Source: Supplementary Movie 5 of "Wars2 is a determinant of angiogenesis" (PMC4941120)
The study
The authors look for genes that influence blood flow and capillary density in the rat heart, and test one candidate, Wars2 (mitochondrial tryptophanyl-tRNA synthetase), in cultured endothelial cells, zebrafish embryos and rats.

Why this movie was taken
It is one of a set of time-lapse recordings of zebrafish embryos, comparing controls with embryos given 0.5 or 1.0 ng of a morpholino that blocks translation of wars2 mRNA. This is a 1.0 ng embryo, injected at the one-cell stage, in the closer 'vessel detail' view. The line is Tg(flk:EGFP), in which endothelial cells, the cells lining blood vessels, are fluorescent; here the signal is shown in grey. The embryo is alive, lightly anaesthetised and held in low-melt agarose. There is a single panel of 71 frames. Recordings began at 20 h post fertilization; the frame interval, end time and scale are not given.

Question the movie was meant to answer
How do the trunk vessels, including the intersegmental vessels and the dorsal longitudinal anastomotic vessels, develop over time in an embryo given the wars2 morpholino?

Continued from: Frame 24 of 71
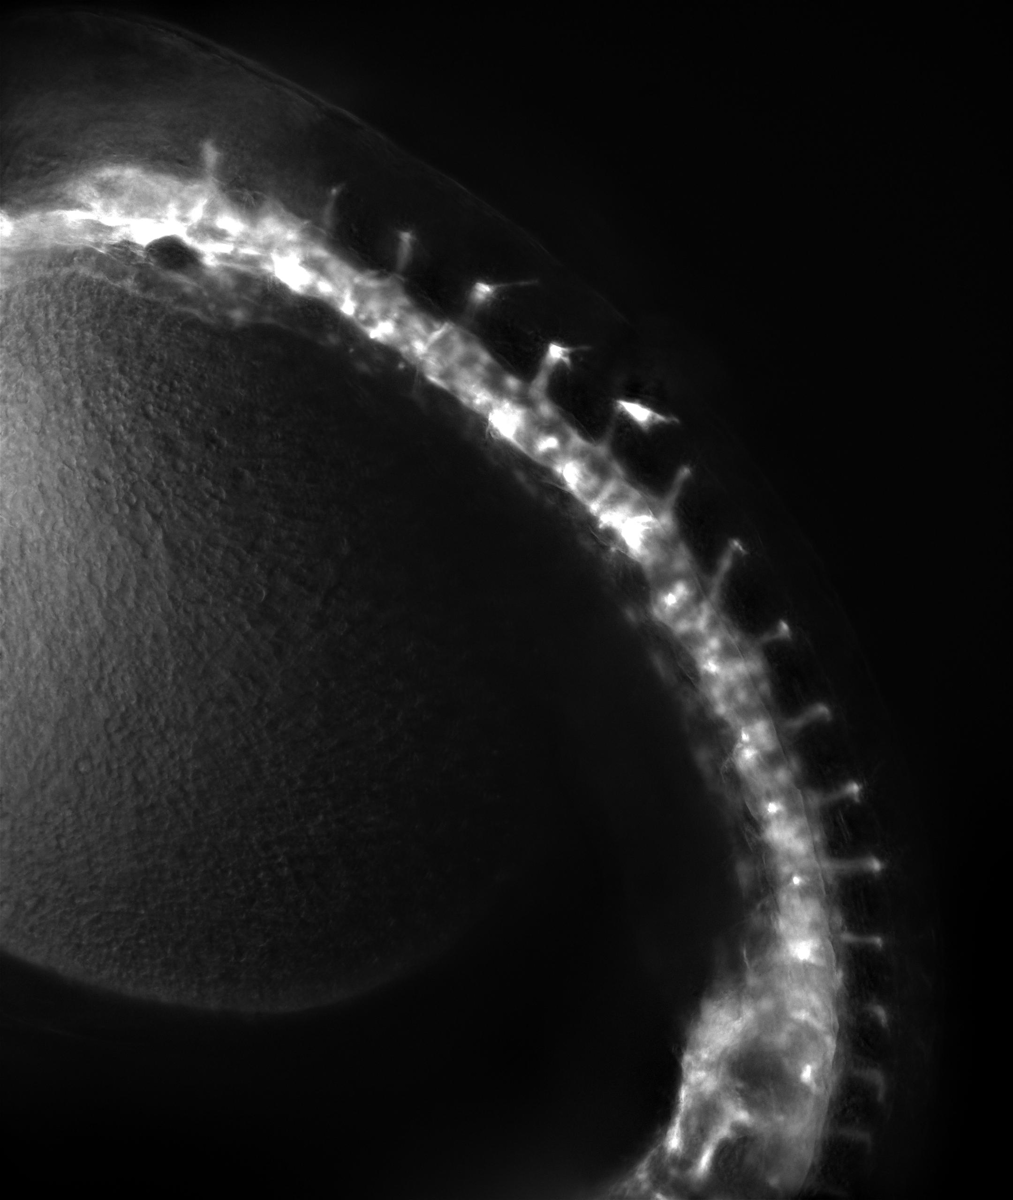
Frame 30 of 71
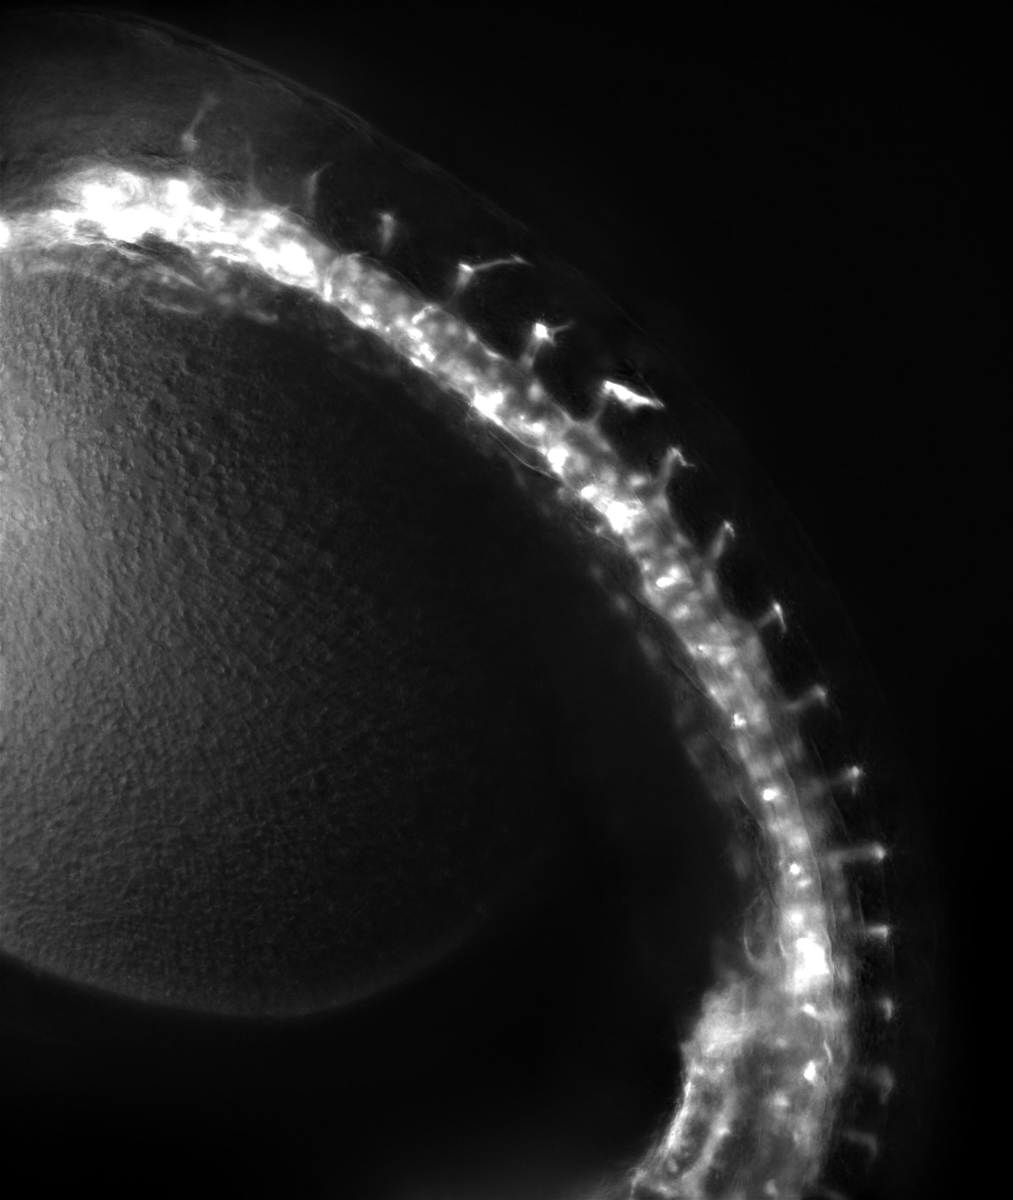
The tip cells are holding and strengthening their protrusions, but most still climb little. The old leader's long tailward process has thickened and gained a broadened end without lengthening much. It has therefore persisted rather than retracting like the earlier hook, perhaps because adhesions and cytoplasm have stabilised it. Its bright neighbour keeps short, changing spikes. The once-isolated cell now has a thicker, plainly visible stalk, so its membership of an intersegmental sprout is well supported.

The headmost sprout is the exception: its cell body has moved away from the cord while a thin process reaches further dorsally. Slow ascent is therefore not uniform. Just tailward of the once-isolated cell, another sprout has hooked its tip, but no neighbours touch, so anastomosis has not begun.

In the mid-trunk cord, endothelial cells form smoother, more continuous edges, consistent with tube maturation. The rounded gap below the anterior cord has narrowed to a slit, and the tail gap has become elongated and crossed by cells, so venous spaces are still being remodelled.

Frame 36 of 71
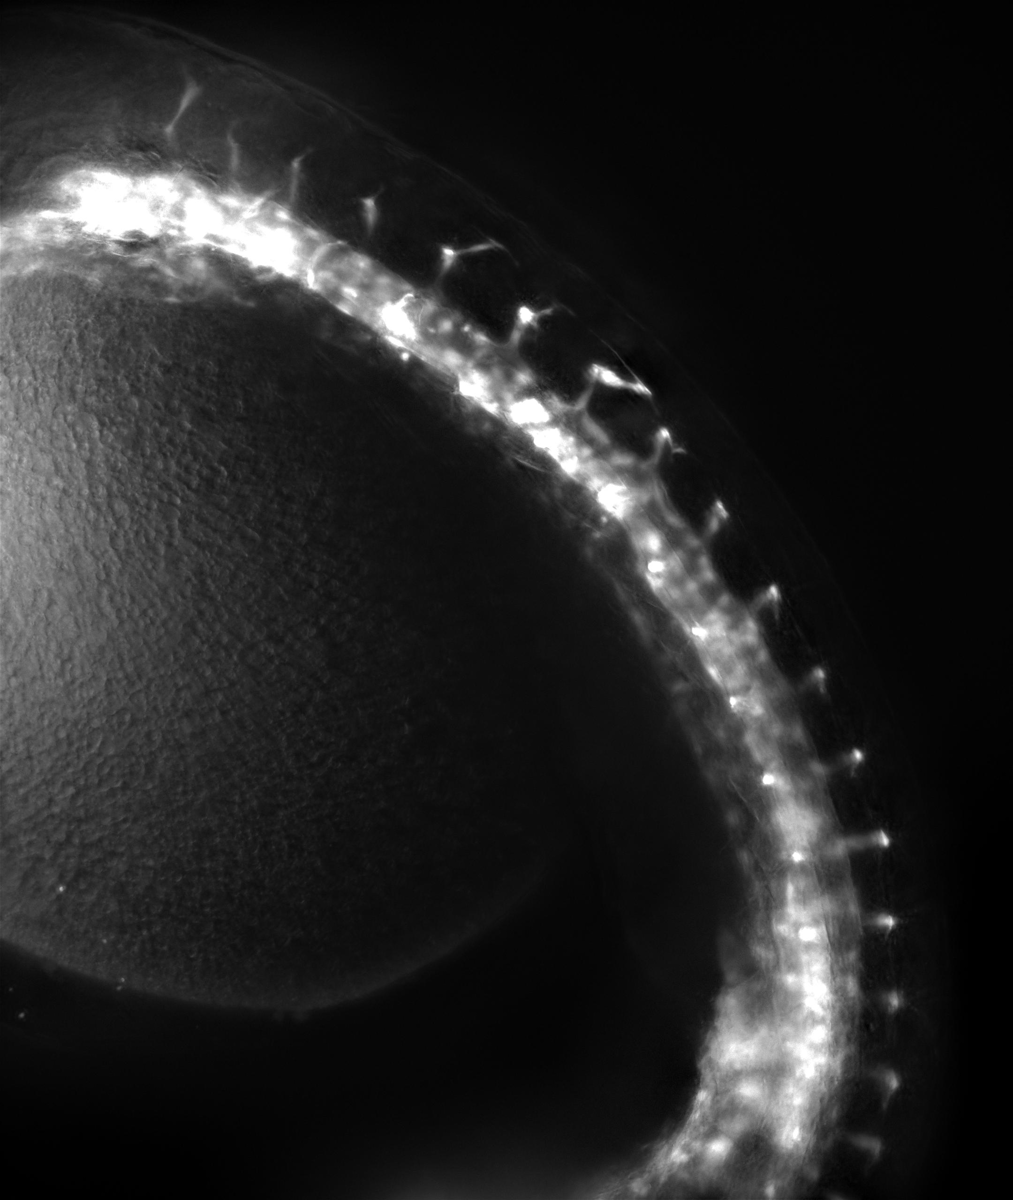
The anterior sprouts keep climbing while the mid-trunk and posterior tip cells hold nearly the same height, so the morphant's ascent is increasingly uneven. In the headmost sprout the broad part of the cell has shifted to its dorsal end, so the cell body is probably following its leading process. The two sprouts behind it have become taller and clearer. Uniformly lost motility is therefore unlikely, though anterior segments are also more mature.

The once-isolated cell is now reaching sideways in both directions. From its dorsal tip a very fine filament has grown headward into the gap toward its bright neighbour, whose own process points to meet it, while a fainter thread leads toward the tailward sprout. These are probably long filopodia seeking partners at a level where ascent has halted; gaps remain, so no anastomosis is visible. The old leader keeps its tailward process and posterior tips remain knobbed. So many sprouts halting at a similar level fits arrest or a long pause near the horizontal myoseptum.

In the mid-trunk cord, bright clumps appear and change shape, probably cells rounding, dividing or shifting; they do not demonstrate flow. The tail plexus's elongated gap is now obscured, through cell packing or defocus.

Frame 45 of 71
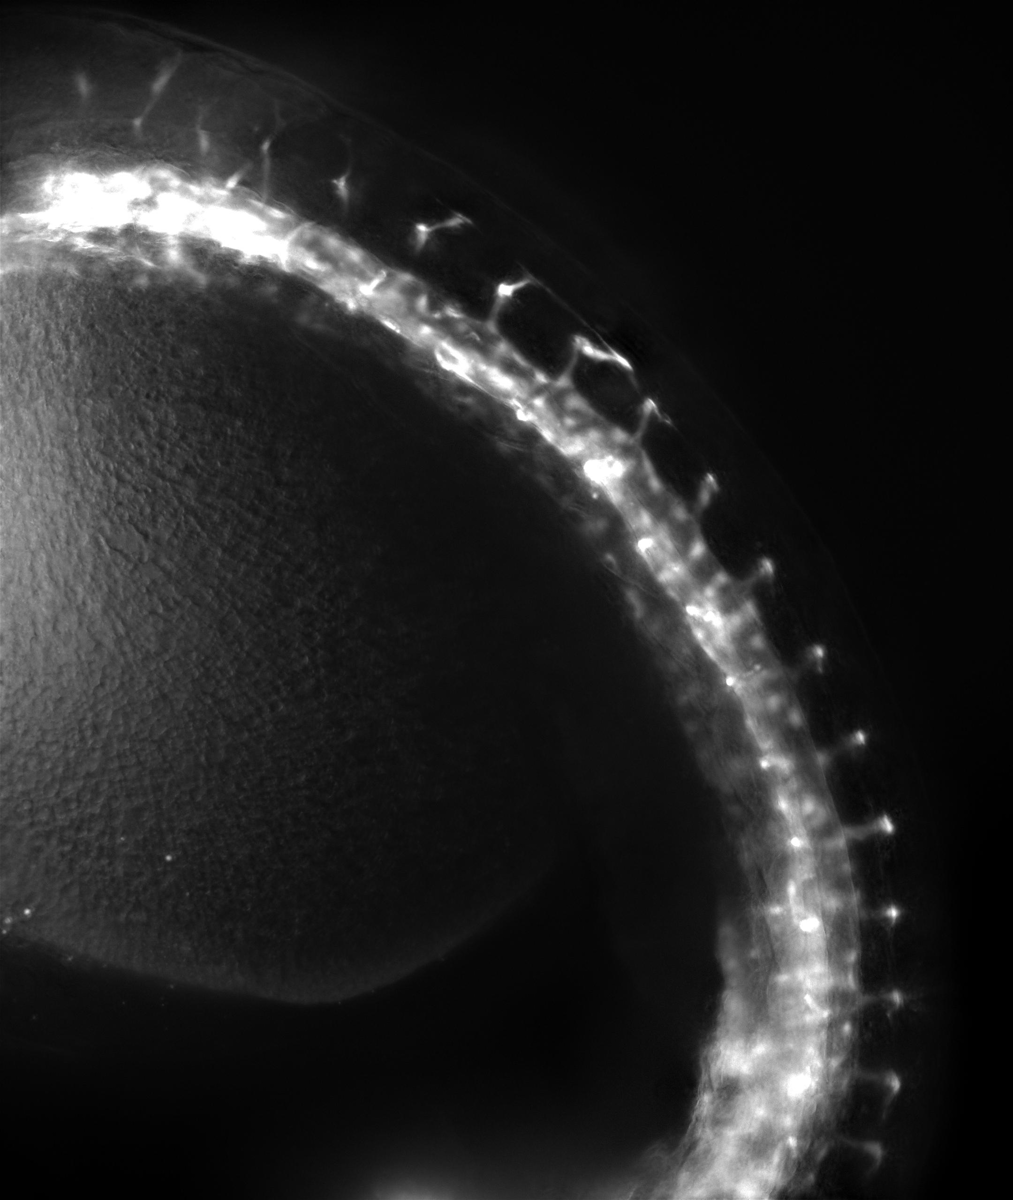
The tip cells are now making lateral contacts without having finished their climb. The once-isolated cell's headward filament has lengthened across the segment and, around frame 39, meets the fine process that its bright neighbour sends up and tailward; the thin bridge then holds to the end of the interval. It arises from the cell's own tip and grew step by step, so it is an endothelial protrusion, and this is probably the first step toward anastomosis. Contact does not show a shared lumen, and it lies below the usual dorsal level. On its other side, the same cell's tailward thread comes close to the next sprout.

The old leader's process has shortened and thickened, so it is less stable than I suggested. Toward the head, several sprouts send thin extensions dorsally, another endothelial cell is visible further forward, and an extra oblique process leaves the cord beside one of the tall sprouts; whether it belongs to the opposite side of the embryo or to a secondary sprout cannot be told. Posterior tips bear filopodia yet remain low, which favours impaired or delayed ascent over lost motility.

In the mid-trunk cord, bright clumps come and go between neighbouring frames, then mostly give way to smoother strands. Some may be loose cells shifting inside a lumen, but steady flow is not shown.

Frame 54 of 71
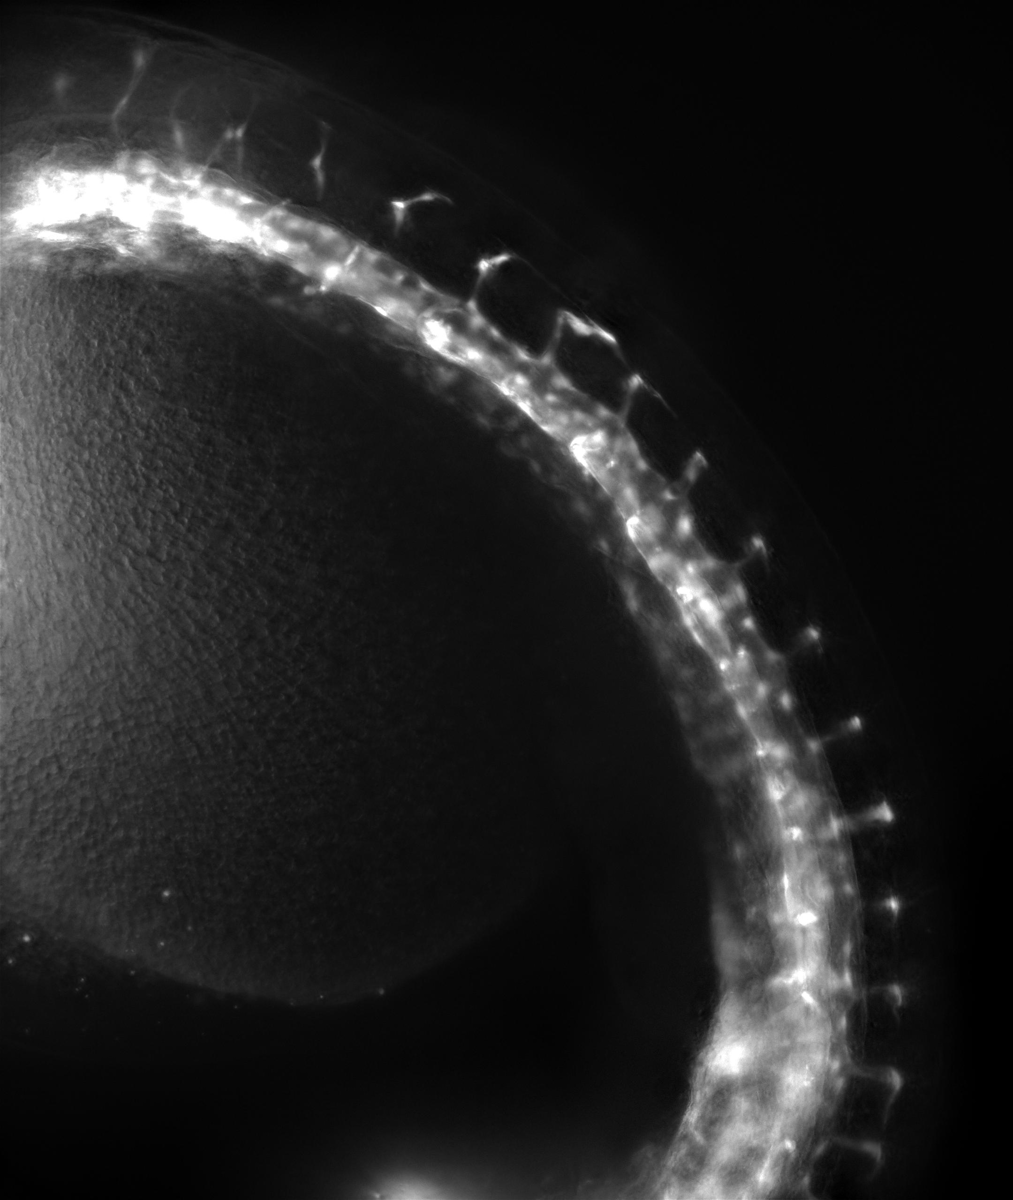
The tip cells remain mostly stalled: mid-trunk and posterior sprouts stay connected and active but gain almost no height, with knobbed or spread tips on short stalks. Cells holding position this long while still changing shape point to blocked or greatly slowed ascent more than to cell loss. In the study's control recording, started at the same stage, mid-trunk sprouts have already reached the dorsal level and joined by about half-way, though general delay is not excluded.

The lateral bridge is not maturing. The filament between the once-isolated cell and its bright neighbour holds until about frame 49, then thins and breaks up, so the contact is probably being withdrawn rather than widened into a vessel. On its other side, the once-isolated cell's thread appears to touch its tailward neighbour around frames 49–53, though overlap could mimic contact; that neighbour sends its own fine process tailward without joining the next sprout.

Toward the head, the oblique process has climbed until its bright end lies beside the tip of the adjacent tall sprout, but contact in depth cannot be judged. The old leader's process is thinner and more arched.

In the cord, bright clumps still shift. From about frame 49 a small bright protrusion lies below the anterior cord, perhaps a venous cell moving ventrally.

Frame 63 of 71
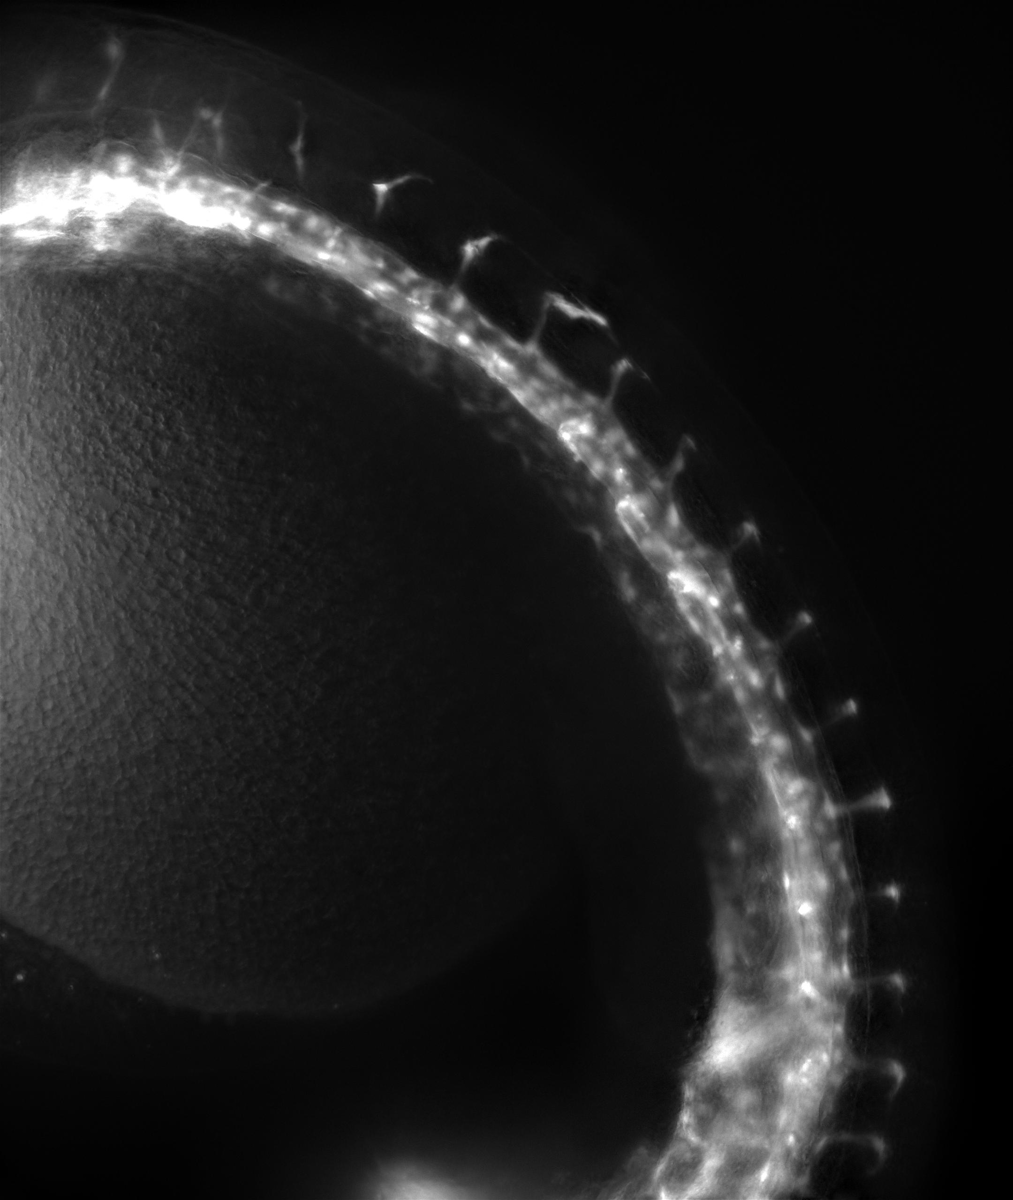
The sprouts stay alive but stalled: mid-trunk and posterior tip cells keep their stalks and reshape their knobbed or spread ends, yet gain no clear height. Stalk attachment and some protrusive activity therefore outlast productive ascent, still favouring arrest over sprout loss, although general delay is not excluded.

Lateral joining has gone into reverse. The filament that bridged to the bright cell is essentially gone, and the once-isolated cell's tailward thread has drawn back, leaving a gap to its neighbour, whose own fine tailward process has shortened. These contacts were real but transient, perhaps because no cell body or stalk followed to stabilise them. Toward the head, the two bright ends of the oblique process and the tall sprout beside it stay side by side without visibly becoming one vessel.

Below the anterior cord, the small protrusion separates from the axis, appears as bright rounded spots around frames 57–60, then disappears; the cell may have died and fragmented, or migrated out of focus.

The anterior cord looks narrower by the end, possibly through tube remodelling or a slight tilt of the embryo. In the tail, endothelial strands outline gaps more clearly, so plexus remodelling probably continues, although flow remains unproven.

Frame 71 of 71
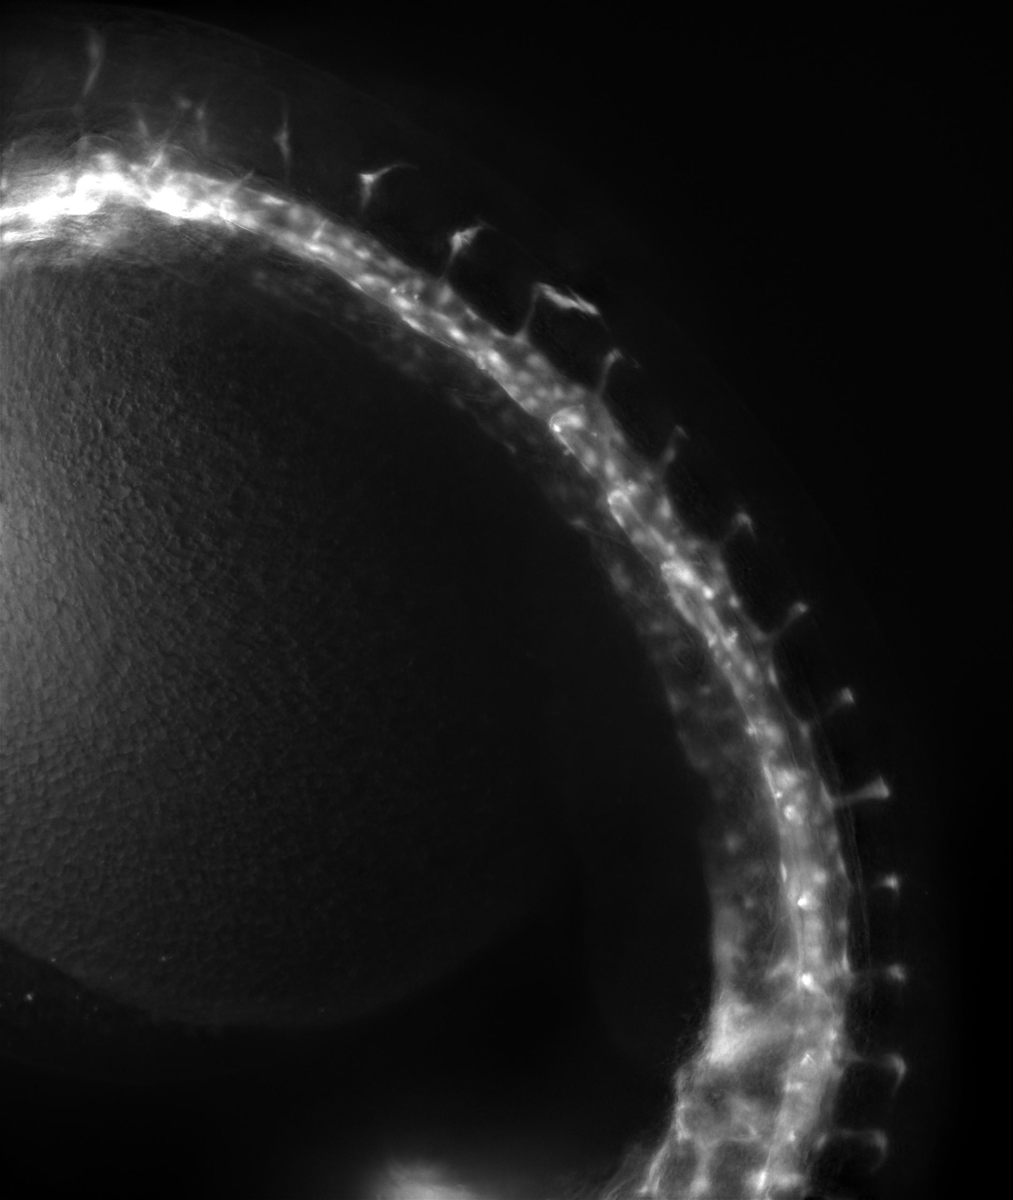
The sprouts end the recording still arrested: over this last interval, mid-trunk and posterior tip cells keep their short stalks and knobbed or hooked ends without clear gain in height. The once-isolated cell remains stretched sideways but unjoined to its neighbours, and no dorsal longitudinal anastomotic vessel is visible. All sprouts shift together slightly, so the embryo moved rather than the cells. Bright clumps still rearrange within the trunk axis, and tail strands still outline gaps, but neither establishes flow.

Across the movie, this morphant assembled its axial vessels and started regularly spaced sprouts, then failed to complete ascent and fusion; only some anterior sprouts climbed further, and lateral bridges formed but did not last. The study's control embryo, by contrast, built tall sprouts and a continuous dorsal vessel by the middle of its recording. That pattern fits a need for wars2 after sprout initiation. Loss of another mitochondrial tRNA synthetase, fars2, likewise shortens intersegmental vessels in zebrafish and slows cultured endothelial migration and proliferation [PMC8440837], so reduced respiratory-chain synthesis probably limits growth here. Because the morpholino acts throughout the embryo, poor somite signalling, general delay or toxicity could contribute; a rescue is needed.

